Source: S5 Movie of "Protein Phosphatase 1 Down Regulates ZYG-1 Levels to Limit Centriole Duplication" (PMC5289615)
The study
The authors use Caenorhabditis elegans embryos to ask whether protein phosphatase 1 (PP1) and its regulators take part in controlling centriole duplication. Centrioles lie at the core of centrosomes, which organise the poles of the mitotic spindle. Embryos express two PP1 catalytic subunits, GSP-1 and GSP-2.

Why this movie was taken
It follows centrosomes through early cell cycles in an embryo in which GSP-1 and GSP-2 are depleted together by RNAi (worms fed a mix of two dsRNA-expressing bacterial strains from the L4 stage for 28 h). Green is GFP::histone, marking chromatin; red is mCherry::SPD-2, marking centrosomes (SPD-2 is a component of centrioles and of the material around them). Live imaging in this study used a spinning disk confocal microscope. Single panel, no control embryo alongside. The printed clock runs from 0 to 34 min over 35 frames, about 1 min per frame. Scale bar 10 µm.

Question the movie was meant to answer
When both PP1 catalytic subunits are depleted, how do the number and position of centrosomes in each cell change, if at all, over the early divisions?

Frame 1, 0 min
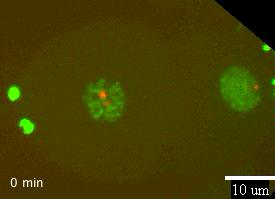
This is a two-cell *C. elegans* embryo: the larger anterior cell, AB, lies next to the compact, bright polar bodies, and the smaller cell, P1, lies posterior to it. Each cell normally inherits one spindle-pole centrosome containing a centriole pair. The centrioles separate, each templates one daughter in S phase under the kinase ZYG-1, and the two resulting centrosomes move to opposite sides of the nucleus to build a bipolar spindle. PP1 reverses phosphorylation on many proteins, so losing GSP-1 and GSP-2 could disturb duplication, but also chromosome or spindle behaviour. The test is whether each cell still keeps to two centrosomes.

AB is ahead, as in normal embryos: its GFP::histone is clumped into condensing chromosomes, as in prophase, whereas P1 chromatin is still smooth and interphase-like. AB carries two mCherry::SPD-2 foci, one brighter, about 2 µm apart over the nucleus. Centrosomes would usually sit at opposite sides by this stage, although separation in depth could be hidden here. P1 shows one clear focus on its posterior side; a second may be unresolved or out of focus. Nothing yet shows excess centrosomes, and SPD-2 foci cannot by themselves count centrioles.

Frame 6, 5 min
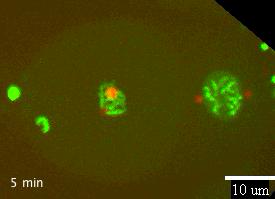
AB passes from prophase into spindle assembly while P1 follows into prophase, so the normal AB-before-P1 order persists despite PP1 depletion. AB's histone-marked chromosomes condense into threads by 2 min, form a ring around the two centrosomes at 3 min, then draw into a compact mass by 5 min. Nuclear envelope breakdown and microtubule capture probably drive that gathering. Two poles seen through a chromosome ring suggest a bipolar spindle lying largely along the viewing depth, which would also explain the closely spaced foci noted earlier, though poor pole separation is not excluded.

P1 shows two SPD-2 foci on opposite sides of its nucleus from 2 min, so the second focus was probably hidden at the start. They line up along the long axis as the nucleus shifts anteriorly, resembling normal centration. SPD-2 foci enlarge, most clearly one in AB, consistent with mitotic recruitment of pericentriolar material. Each cell still has two centrosomes, with no excess yet.

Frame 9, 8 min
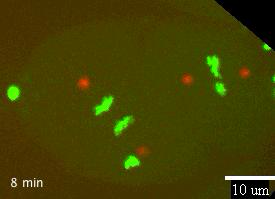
AB goes from spindle assembly to anaphase in about 3 min: its chromosomes form a tight plate between two well-separated poles at 7 min, and by 8 min two parallel sister sets have moved apart with no obvious bridge. So separase-driven cohesin loss still works here. This bipolar spindle shows that AB's close foci did not reflect lasting failure of centrosome separation. The spindle tilts from transverse toward oblique, as AB's normally does in anaphase.

P1 loses its diffuse nuclear histone haze by 6 min, indicating envelope breakdown, and its chromosomes congress between two poles along the long axis. By 8 min they form a long plate with a gap, perhaps imperfect alignment or a depth effect.

The crescent-shaped polar body leaves the anterior end and travels along AB's edge to its far spindle pole, about 9 µm between 6 and 7 min. A polar body also leaves the anterior end during AB's division in a wild-type embryo from this study, so PP1 loss need not explain it. Probably it rides cortical flow on AB's surface; nothing here places it inside the cell.

Both spindles have one SPD-2 focus per pole, with no sign yet of excess centrosomes.

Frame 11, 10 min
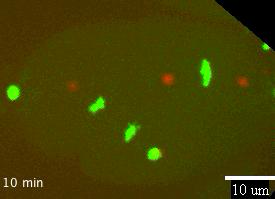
AB moves into late anaphase and starts to exit mitosis, while P1 is still at metaphase. AB's sister chromatin sets separate steadily, from about 5.5 to 8.5 µm apart between 8 and 10 min, and shorten into denser masses. Its poles also spread, consistent with anaphase B, probably driven by cortical dynein pulling on astral microtubules. The cytoplasmic outline seems to notch inward opposite the spindle midzone, perhaps an early cleavage furrow. SPD-2 dims at AB's anterior pole, as expected if pericentriolar material is starting to disperse, though focus drift could contribute.

The polar body stays with AB's other pole, rounds up and largely masks its centrosome. It could do that while resting on the cell surface over the pole, so this overlap does not show that AB has taken it in.

P1's plate gap closes by 9 min and its chromosomes form a compact bar midway between the poles, so the gap was no lasting alignment failure. P1 has two SPD-2 foci, but AB's masked pole cannot be counted reliably.

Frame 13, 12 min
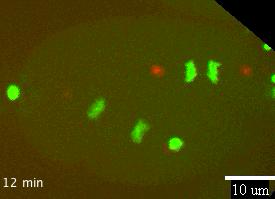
P1 now enters anaphase while AB's daughters leave mitosis, so both cells have separated their sister chromatids despite PP1 depletion. P1's chromosomes still form one plate at 11 min, but by 12 min they are two parallel sets about 4.5 µm apart with no clear bridge. Its poles spread from about 15 to nearly 18 µm only in that last minute, alongside chromatid separation, as expected for anaphase B. Just before, the whole spindle tilted and then realigned, which suggests fluctuating cortical pulling on its poles.

AB's sister chromatin becomes dimmer and broader, consistent with decondensation, and the sets move apart only slightly. SPD-2 fades almost to background at the anterior AB pole, probably as pericentriolar material disassembles, although focus drift remains possible. The rounded chromatin body shifts posteriorly and stays compact, so it is not following AB's decondensation. A faint SPD-2 haze beside it may be AB's other centrosome. P1 still has two foci; fading AB centrosomes cannot yet be counted securely.

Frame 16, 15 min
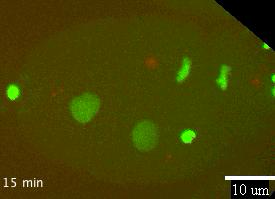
AB's two daughters enter interphase while P1 reaches late anaphase. By 13 min the AB daughter chromatin has become smooth and rounded, and by 15 min each nucleus is about 5–6 µm across with diffuse histone, as expected when nuclear envelopes reform, chromatin decondenses and import swells the nucleus.

The anterior AB daughter now has two small SPD-2 foci about 2 µm apart where one faded pole lay. Probably its inherited centrioles have disengaged and separated as pericentriolar material dispersed. Two is the normal number for a new cell cycle, so this is not amplification. The other daughter shows one small focus, perhaps an unresolved pair. That focus emerges as the compact chromatin body moves away from it, confirming a masked AB centrosome and arguing against lasting attachment between them.

P1's chromatin sets part from 4.5 to about 8 µm and its poles from 18 to 21 µm. Its two SPD-2 foci broaden and dim, the posterior more, as disassembly begins.

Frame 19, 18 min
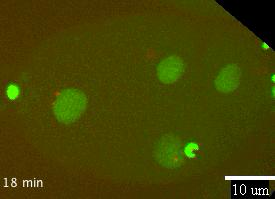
P1's daughters, EMS and P2, now leave mitosis, giving the embryo four interphase nuclei. Their chromatin broadens at 16 min and forms smooth oval nuclei about 5–6 µm long by 17–18 min, roughly 4 min after AB's daughters, so mitotic exit still works after PP1 depletion. SPD-2 at the EMS pole fades to a broad haze and is barely detectable at P2, as pericentriolar material probably disperses; neither cell's centrosomes can be counted yet.

In the AB daughters, the nuclei move to their centrosomes. The anterior nucleus shifts about 3 µm and the other nearly 6 µm, while their SPD-2 foci stay almost in place and end up at or over the nuclei. In other work on this embryo, envelope-anchored dynein and the ZYG-12/SUN-1 linker make this attachment; that machinery probably still works here. The anterior daughter has two foci, one fainter, about 2 µm apart; the other shows one. No excess is visible. The condensed chromatin body now sits beside the posterior AB daughter's nucleus but remains separate.

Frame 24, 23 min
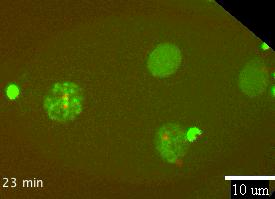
The two AB daughters, ABa and ABp, enter prophase while EMS and P2 remain in interphase, so PP1 depletion has not erased lineage-specific timing. Their smooth histone becomes granular at 21–22 min and thread-like by 23 min, most clearly in ABa, as chromosomes condense.

ABp's second SPD-2 focus appears at the nuclear edge from 21 min and lies about 6 µm from the first by 23 min, so the earlier single focus was probably an unresolved or hidden pair. ABa's two foci brighten over the nucleus, probably through SPD-2 recruitment, and their axis turns. They remain about 2 µm apart in this view, which could mean incomplete separation or poles aligned in depth, consistent with the usual left–right divisions of these cells. Neither cell clearly has more than two.

EMS and P2 nuclei swell and move about 2 and 5 µm toward their inherited centrosomes, probably through dynein. Their SPD-2 is too faint to count.

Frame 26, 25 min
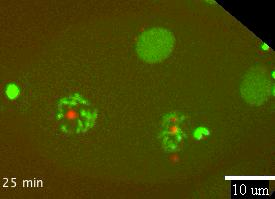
ABp now shows the first clear excess: three SPD-2 foci. Its upper focus becomes double at 24 min and by 25 min forms two foci about 2 µm apart, with the third some 6 µm away. So the single upper focus at 23 min probably hid two centrosomes. All three lie among or beside chromosomes, which now form lobes between them, as an emerging multipolar spindle might produce. If PP1 normally restrains duplication, an extra centriole made in the previous cycle could seed this pole; premature disengagement or fragmented pericentriolar material could also give an extra focus.

ABa and ABp lose their diffuse histone haze by 25 min, indicating nuclear envelope breakdown. ABa's two foci converge into one large, bright focus inside a chromosome ring, probably two poles overlapping in depth, as in AB earlier, so its count is uncertain.

EMS, still in interphase, moves about 3–4 µm further toward its centrosomes, where two faint foci are now resolvable, the normal number. P2's remain uncountable.

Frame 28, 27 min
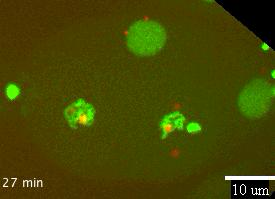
ABp is building a spindle with three SPD-2 foci that are no longer clustered, which strengthens the case for an extra pole. The upper focus, faint at 26 min probably because it left focus, is beyond the chromosomes at 27 min. The upper pair has thus gone from about 2 to nearly 5 µm apart, and the middle focus is still about 5 µm from the lower one. The chromosomes gather into a bent, two-armed mass instead of a straight plate, with the middle focus on one arm, as expected if microtubules from three poles compete for kinetochores. Independent movement makes a passing pericentriolar fragment less likely, though SPD-2 alone cannot show how many centrioles each pole holds.

ABa's chromosomes contract from a ring into a compact disc. A faint second SPD-2 focus reappears beside the bright one, consistent with two poles stacked in depth; no excess is shown.

EMS remains in interphase as its two centrosomes part from about 2 to 5 µm around the nucleus, probably by dynein. P2's faint SPD-2 remains uncountable.

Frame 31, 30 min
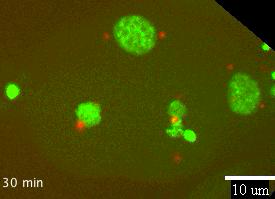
ABp's spindle now behaves as a three-pole array. Its bent chromosome mass has split into two by 28 min: a compact one between the middle and lower SPD-2 foci, and a fainter one on the other side of the middle pole, with the faint upper focus beyond it. By 30 min the middle pole sits between the two masses, about 7.5 µm from the lower pole. Probably the middle centrosome shares two half-spindles, with kinetochores captured toward different neighbours. Sister separation cannot be told apart from this partitioning, but unequal chromosome inheritance is likely.

ABa's chromosomes compact into a dense mass and its bright focus moves to the edge by 30 min. Anaphase along the viewing depth is possible, and its pole count stays unresolved.

EMS enters prophase, its histone turning granular as its two centrosomes spread from 5 to 11 µm onto opposite sides. P2 lags slightly and at last shows two clear foci on opposite sides. Separation therefore works here, and neither cell shows a clear excess.

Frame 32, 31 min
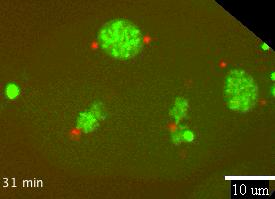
ABp's three poles keep moving apart: the faint upper SPD-2 focus goes from about 5 to 9 µm from the middle one, while the lower gap shrinks to about 6 µm. The middle focus now lies beside the junction of two loose, irregular chromatin masses. Microtubules probably pull chromosomes toward different poles, but neither mass looks like one of a clean pair of sister sets, so anaphase cannot be read here. The persistent compact chromatin body overlaps the lower mass, making chromosome inheritance harder to judge.

ABa's dense mass resolves into a bright lobe next to its SPD-2 focus and a fainter one about 3 µm farther away. This supports tilted anaphase, with one sister set partly out of focus. The opposite pole is too faint to count.

EMS condenses its chromatin into coarser clumps, and P2 becomes granular, entering prophase. EMS's nucleus shifts about 3 µm anteriorly together with its two centrosomes, as a linked unit. SPD-2 sharpens at EMS's poles and P2's anterior-side pole, consistent with mitotic recruitment. Both cells still show two foci.

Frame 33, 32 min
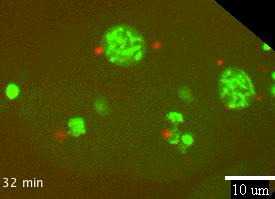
ABp now appears to enter a three-pole anaphase, but its chromatin does not separate cleanly. The upper mass divides into a compact bar facing the middle SPD-2 focus and a fainter set about 5 µm away, toward where the upper pole last lay, with a clear gap between them. The lower mass leaves one clump at the middle pole and a small faint one toward the barely visible lower pole, partly masked by the compact polar body. Separase probably released sisters in both half-spindles. A strand of chromatin still joins the upper bar to the clump at the middle pole; no such link persisted between AB's or P1's sister sets. It may be entangled DNA or chromosomes attached to competing poles. The middle pole would probably collect most chromatin and each outer pole less, making unequal inheritance likely.

ABa confirms tilted anaphase with two chromatin sets, now about 6 µm apart instead of 3. Its visible pole moves outward while staying about 3.5 µm from its set, favouring anaphase B. The other pole remains unseen.

EMS condenses thick, rod-like chromosomes and P2 finer threads, both still in prophase with two centrosomes.

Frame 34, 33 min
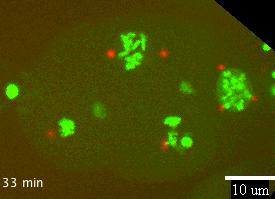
P2 now shows a third SPD-2 focus, the second case of excess centrosomes in this embryo. The foci sit around its nucleus about 7–9 µm apart, the new one at the edge nearest ABp's spindle, where at most a faint trace lay at 32 min. P2's earlier count of two was therefore probably incomplete. Because ABp and P2 descend from different two-cell blastomeres, a one-off accident becomes less likely and a shared centriole defect after PP1 depletion more likely. Overduplication, premature disengagement and centriole fragmentation remain possible. P2's nuclear outline also roughens, suggesting imminent envelope breakdown.

EMS has lost its nuclear haze, so its envelope has broken down. Microtubules now probably gather its rod-like chromosomes between two poles about 10–11 µm apart.

In ABp, the upper half-spindle's sets part from about 5 to 7 µm across a clear gap. The inner set lags the outward-moving middle pole, their distance growing from about 4 to 5 µm, so spindle elongation rather than chromosomes closing on that pole explains the separation better. The chromatin strand still ties this set to the clump beside the pole. The middle pole's SPD-2 stretches and dims, as does ABa's visible pole, consistent with pericentriolar disassembly.

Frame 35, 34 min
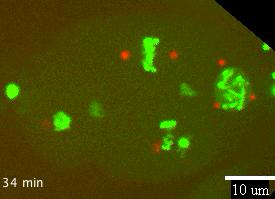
EMS reaches metaphase within about a minute of envelope breakdown: its scattered rod-like chromosomes now form a straight plate about 7 µm long, midway between two SPD-2 poles about 10 µm apart. A normal pole number thus still supports rapid congression under PP1 depletion, while the whole spindle shifts 2–3 µm posteriorly.

Its sister P2 keeps three distinct foci, 7–9 µm apart around thickening chromosomes, making a transient fragment of pericentriolar material less likely. The excess is therefore not uniform, even between sisters. P2 will probably build a multipolar spindle, but none has formed yet.

In ABp, the upper half-spindle's sets are now about 7.5 µm apart. Its inner set remains joined by a chromatin strand to the clump near the middle pole, about 3.5–4 µm away, so segregation there is incomplete and unequal inheritance remains likely. ABa's sets hold at about 7 µm as its visible pole fades, probably marking mitotic exit.

The movie ends with extra centrosomes clear in ABp and P2, two in EMS and ABa unresolved. This fits PP1 restraining duplication, but SPD-2 foci cannot exclude premature disengagement or centriole fragmentation.

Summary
In *C. elegans* embryos, each cell normally inherits one centrosome. Its centrioles separate and duplicate, and the resulting two centrosomes organise a bipolar spindle. In this GSP-1/GSP-2-depleted embryo, the first divisions followed that pattern. AB formed two poles and began anaphase by 8 min, and P1 did so by 12 min, each separating sister chromatids without a clear bridge. SPD-2 dispersed as the cells left mitosis, and four interphase nuclei were present by 17–18 min.

The next cycle differed. ABp showed three SPD-2 foci from 24–25 min. They moved apart independently as its chromosomes bent and then split into two masses (27–30 min), and a probable three-pole anaphase followed from 32 min, with a chromatin strand still linking two of its sets at 34 min. EMS separated two centrosomes and reached metaphase at 34 min, while its sister P2 showed three around its nucleus at 33–34 min. ABa probably divided along a tilted axis, with its pole count unresolved. Nuclear centration, chromosome condensation and AB-before-P1 timing still worked, so the cell cycle was not generally blocked.

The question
Centrosome number rises above two in some cells, but only after apparently bipolar divisions of AB and P1. Those cells have two poles (7–12 min); ABp has three from 24–25 min and P2 three at 33–34 min, while EMS keeps two. The extra centrosomes separate, act as an additional spindle pole in ABp, and surround the nucleus in P2. The movie answers clearly that excess occurs in this embryo, but only partly how general it is or whether PP1 loss causes it: there is one embryo, no control alongside, and ABa is uncountable. This study's movie of an embryo mutant for the PP1 regulator SDS-22 also shows extra centrosomes first at the four-cell stage, which supports a PP1 link. A delay of one cycle fits overduplication in AB and P1, but SPD-2 foci cannot exclude premature disengagement or fragmentation. In worms lacking SSNA-1, centriole fragmentation also gives three-pole spindles mainly from the four-cell stage (PMC12141670).

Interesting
1. Sisters EMS and P2 differ, with two and three centrosomes. In the SDS-22 mutant movie they also differ, with two and four, so a focus hidden in depth is a less likely explanation. Overduplication may affect P1's two poles unequally, perhaps depending on centriole age or local ZYG-1 level. Two embryos cannot establish a lineage bias. Full z-stacks, SAS-4 centriole counts and age-marked centrioles would test this.

2. ABp apparently enters anaphase with three poles, 6–7 min after envelope breakdown, much as ABa does after about 6 min. So the third pole causes no long delay, perhaps because the checkpoint does not detect multipolarity once kinetochores attach. The upper set separates cleanly from its partner, but the inner set stays linked to chromatin at the middle pole. Another GSP-1/GSP-2-depleted embryo in this study has anaphase bridges, so PP1 loss itself, as well as three poles, could explain the link. Kinetochore and tubulin markers, with and without MDF-1 depletion, would separate these causes.

3. A compact chromatin body, very probably the second polar body, moves to an AB pole by 8 min and stays condensed beside ABp's chromosomes. A polar body also moves in from the anterior end during AB's division in this study's wild-type movie, so this is probably normal. AB-lineage cells usually engulf the second polar body about 5 min after the four-cell stage begins, and its chromosomes at first stay condensed inside its own membrane (PMC11581207). ABp may do so here, but without a membrane marker the moment of uptake cannot be seen.

